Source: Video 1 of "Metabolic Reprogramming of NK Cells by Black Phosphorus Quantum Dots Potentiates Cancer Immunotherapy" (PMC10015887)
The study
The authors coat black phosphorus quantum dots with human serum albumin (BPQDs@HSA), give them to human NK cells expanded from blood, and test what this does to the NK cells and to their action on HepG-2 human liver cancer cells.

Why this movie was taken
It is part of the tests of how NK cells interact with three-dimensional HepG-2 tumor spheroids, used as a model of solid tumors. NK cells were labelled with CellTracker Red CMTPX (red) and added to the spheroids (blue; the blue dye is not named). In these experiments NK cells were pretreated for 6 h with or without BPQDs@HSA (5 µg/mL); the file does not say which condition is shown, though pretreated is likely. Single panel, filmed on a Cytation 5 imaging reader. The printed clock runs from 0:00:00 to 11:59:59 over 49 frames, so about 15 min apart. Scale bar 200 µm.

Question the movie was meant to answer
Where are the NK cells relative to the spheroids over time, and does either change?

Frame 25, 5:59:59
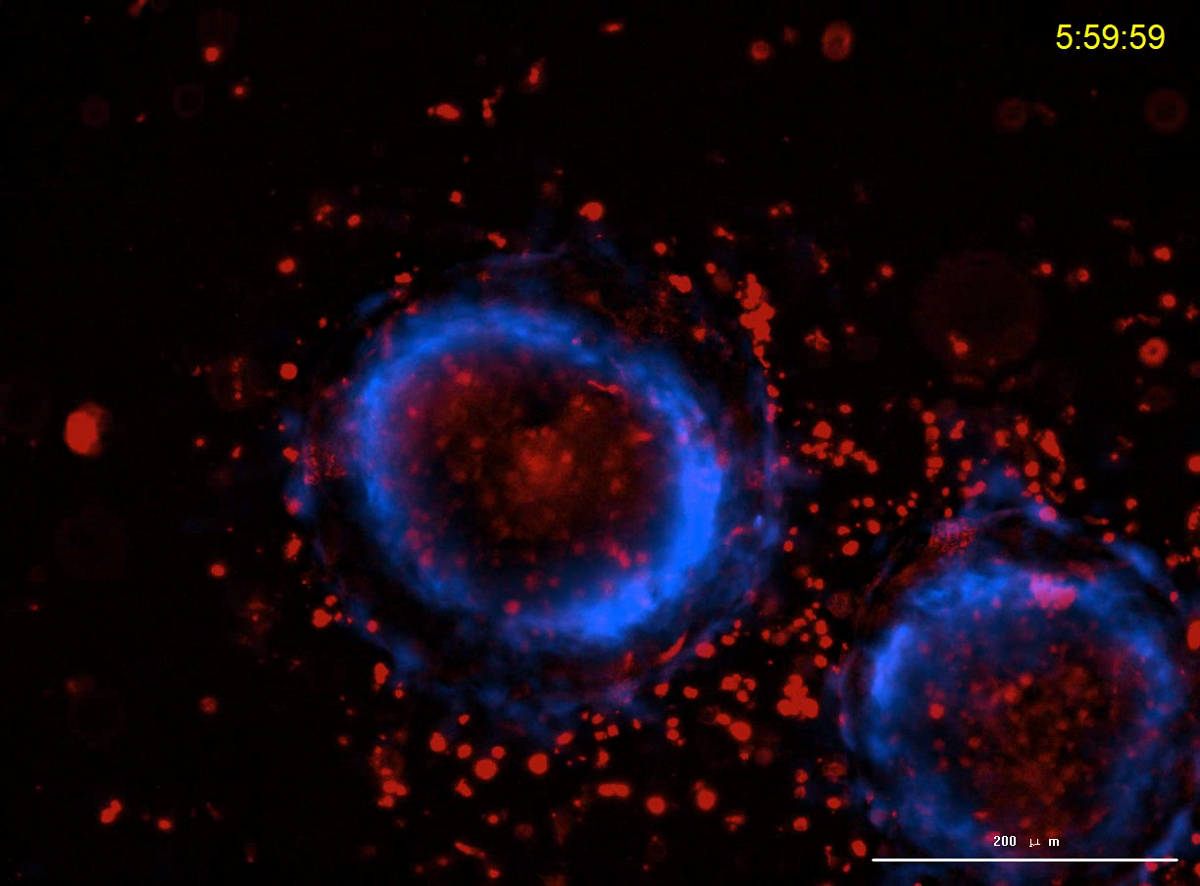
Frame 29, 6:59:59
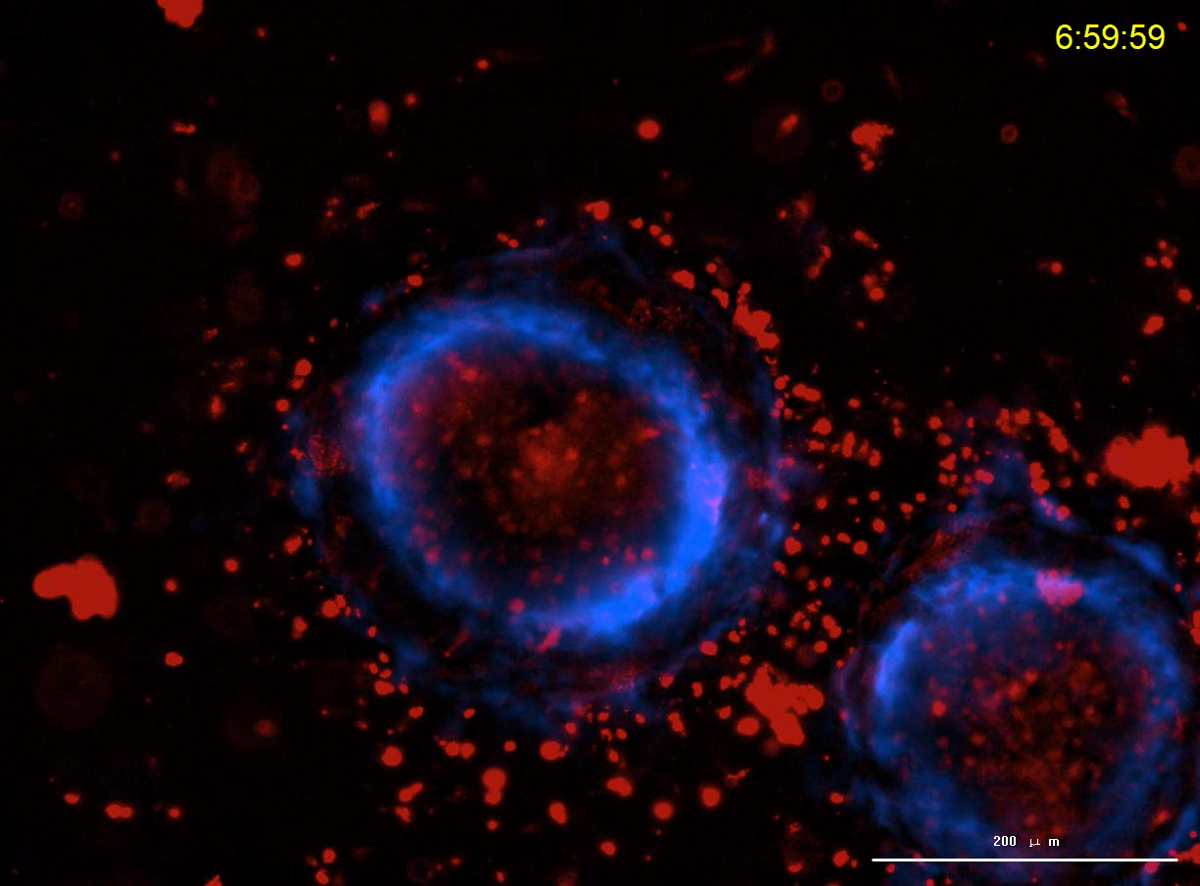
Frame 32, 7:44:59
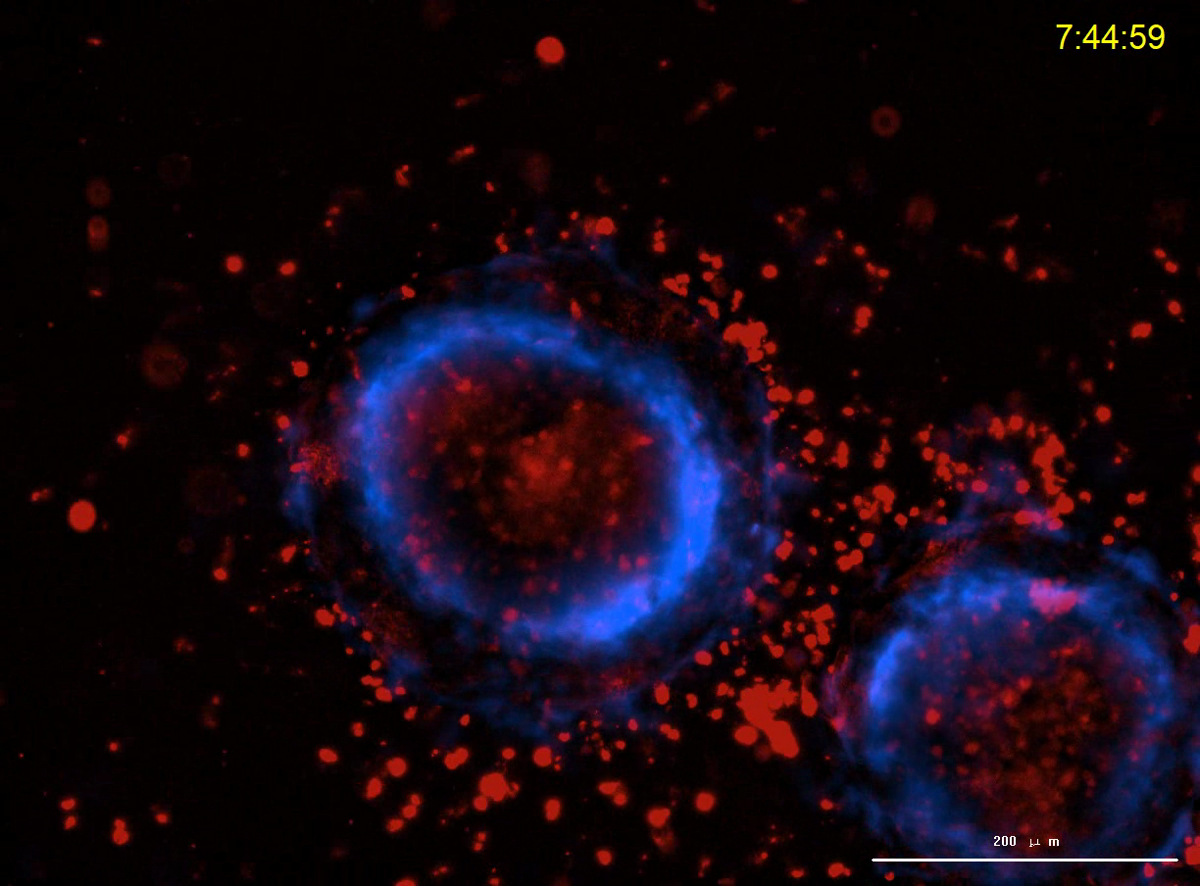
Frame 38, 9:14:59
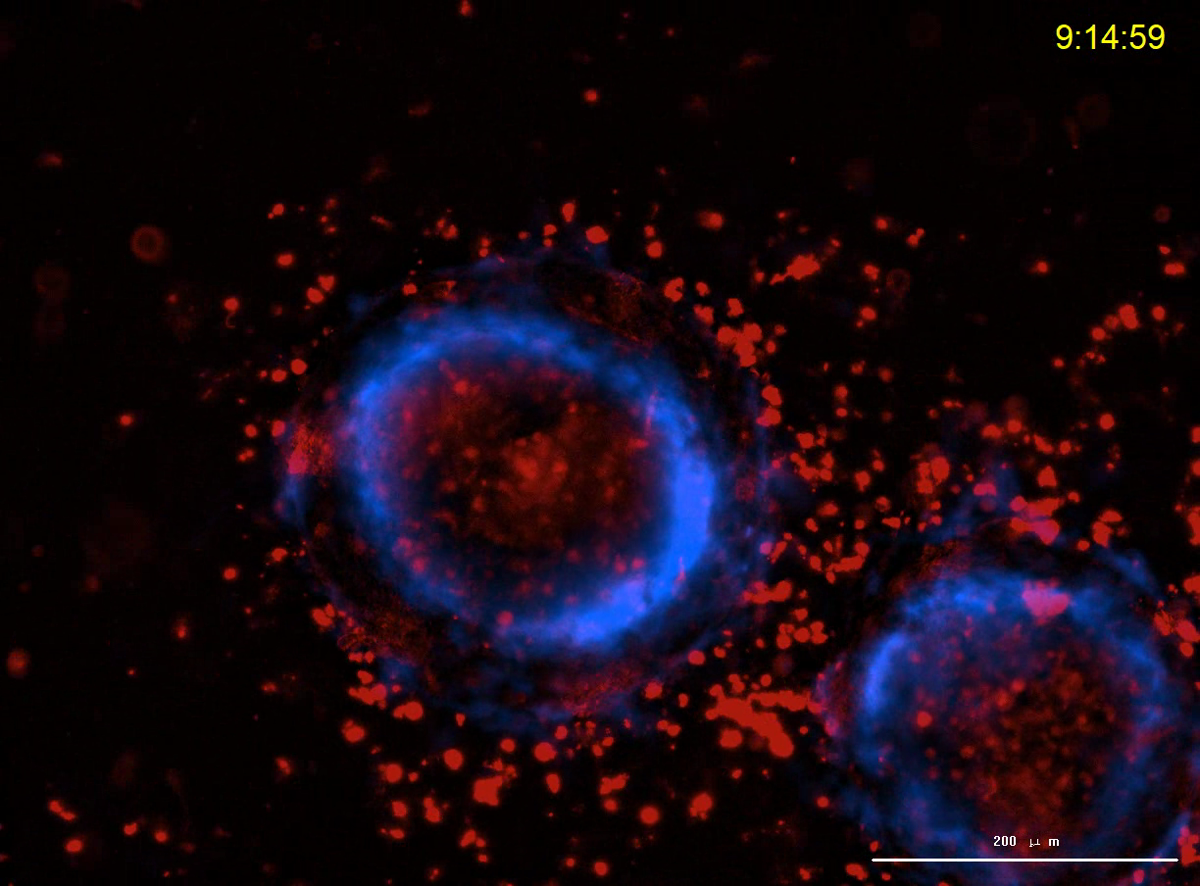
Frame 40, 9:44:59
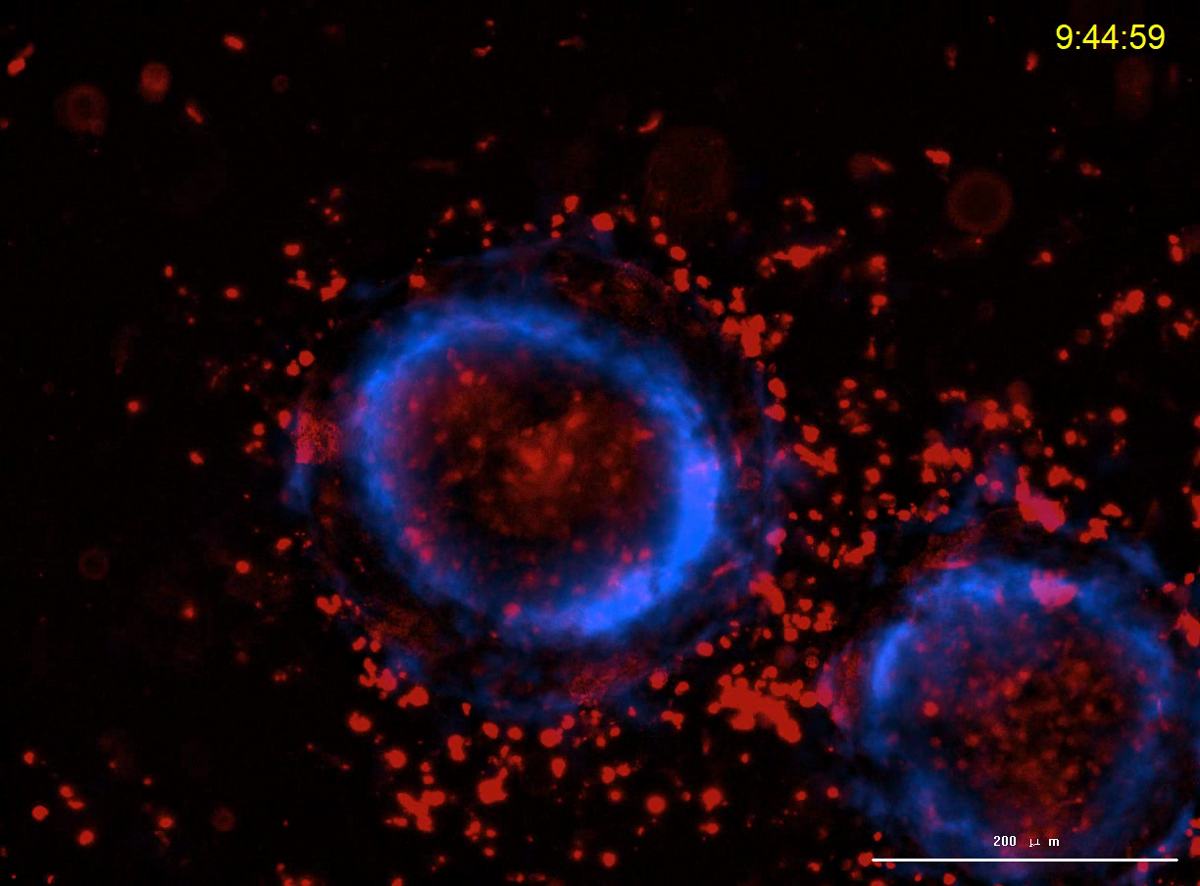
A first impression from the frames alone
The neighbour's flank bulge becomes mixed tracker and tumor signal while the shell crescent behind it weakens. At 6:00 the bulge is faint and mostly tumor dye. By 9:15 it carries clear tracker signal, and from 10:15 to 12:00 it is a pointed, double-signal cone facing the NK clump. The bright shell crescent just behind it is thinner and dimmer at the end than at 6:00. This is the best candidate for local NK entry, or for NK cells loosening HepG-2 material, because two changes meet at one place beside a lasting NK group. NK cells lying above or below the bulge, tracker leaking into tumor cells, tilt or bleaching could look the same, and the whole shell of this spheroid also dims.

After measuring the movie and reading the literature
Tumor edge reddens and bulges beside immune clump
At one place on one tumor ball, the edge facing a clump of natural killer cells pushed out slightly and gained immune-cell dye while tumor dye behind it faded, but six other places that reddened kept their tumor dye, so the clump cannot be named as the cause.

What could not be tested comes first: one focal plane, no death dye and no depth, so entry and killing are untested, and this is one flank of one spheroid.

What is seen: the flank facing the NK clump gains tracker signal after 7 h (about 41 to 91-94), keeps its tumor dye (about 52), and its rim moves out about 7 µm, while the crescent behind falls from 108 to 82. The fading is local: 0.71-0.79 of its 6-h value in windows at 163-187 degrees, 0.83 at 193, and 0.87-1.01 elsewhere.

Three measurements narrow the first reading. Red was already rising at about 2.5 h, before any clump. The fading is deepest at 169 degrees, beside and not at the clump (186-190), and it reaches the inner zone (0.70-0.80). Red gain alone does not bring fading: of seven sectors on both spheroids that gained at least 20 red levels, one lost more than 15% of its blue; of ten NK-rich sectors, one did. Of the two sectors that lost so much, the worse one gained almost no red (2 levels).

My own first explanation, tilt or lost focus, also failed. Of 35 interior red spots followed for the last six hours, 27 moved outward and two inward, a 6-7% spread with no consistent sideways shift; a 5% test expansion was read back as 5%. Sharpness in the fading flank did not fall, and rotation was nil with a working control. So the spheroid flattened or changed height, or NK cells spread outward within it; these cannot be separated, and none explains why one flank fades.

Is tumor material pushed outward? At 195 degrees skirt blue rises 1.40-fold with red-bright pixels masked, but in the clump sector itself the apparent 1.20-fold gain drops to 0.94. This is mixed evidence.

I therefore favour separate processes: general gathering of red signal around the loose skirts, and a change of this spheroid that includes one fading flank (about 50%). Local NK opening or killing stays possible (about 25%).

The source paper reports gathering after 2 h and penetration by 12 h from this movie and Fig 2E (blue labelled Hoechst), but not this flank. PMC4422268 already shows NK groups at a spheroid's edge with partial infiltration; only this single side-by-side event is left as new. Confocal time series with a death dye, comparing many clump-bearing and clump-free flanks, would decide.

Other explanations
1. NK cells open or push out the skirt and kill or loosen HepG-2 behind it, ~25%. For: clump by frame 25, then red step, rim shift and crescent decline; at 195 deg skirt blue rises 18 to 25 (1.40) even with red-bright pixels masked, so some tumor dye may move outward. Against: at 180 deg, the clump sector, masked skirt blue is 0.94, so no gain; loss is off-centre and reaches the inner zone; 9 of 10 NK-rich sectors do not lose >15%; red began before the clump; bulge-red and crescent-blue steps correlate positively (0.30), and clump and bulge red do not (0.09, p=0.56).
2. Tracker released and taken up by HepG-2 or debris, ~10%. Stippled diffuse red fits, but was not tested.
3. Tilt or defocus alone, ~10%; tests above are mostly against.
4. Bleaching or registration alone, ~5%; top and right shell stay flat after 6 h. Angle-dependent bleaching was not tested.

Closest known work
Nearest: PMC4422268 (passages opened): primary NK cells on cervical cancer spheroids stay mostly in peripheral 'proliferation cones'; a fraction infiltrates; spheroids are destroyed. Same: NK groups at the edge. Differs: 24-48 h end points, infiltration shown by cell separation, no flank followed. Left as new: only one flank where red gain, a ~7 µm rim shift and tumor-dye loss lie side by side.
PMC9166723 (passages): T cells recruit further T cells and cooperate in fragmenting B16 spheroids; death marker used.
PMC12520373 (passages): time-lapse NK killing; death starts at the edge or centre according to cell line.
PMC10015887 (passages): source, general penetration only.
PMC10022190 (NK cells on liver cancer): search listing only, not opened.

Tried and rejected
- Tilt as the main cause (my first reading, from one red spot): rejected; 35 tracked spots spread outward, they do not shift together.
- Defocus of the flank: not supported; sharpness 1.13-1.17.
- Rotation: none; the estimator recovers known rotations.
- Whole-image drift: registered; changes persist.
- Uniform bleaching: sectors differ, 0.71-1.01.
- Red bleed into blue as the whole cause: bulge blue ~53 against NK 15. But it matters in the skirt: at 180 deg the apparent 1.20 gain becomes 0.94 once red-bright pixels are masked.
- NK density as predictor of loss: no correlation; few, neighbouring sectors, so weak power.
- Video 2 as a replicate: not comparable.

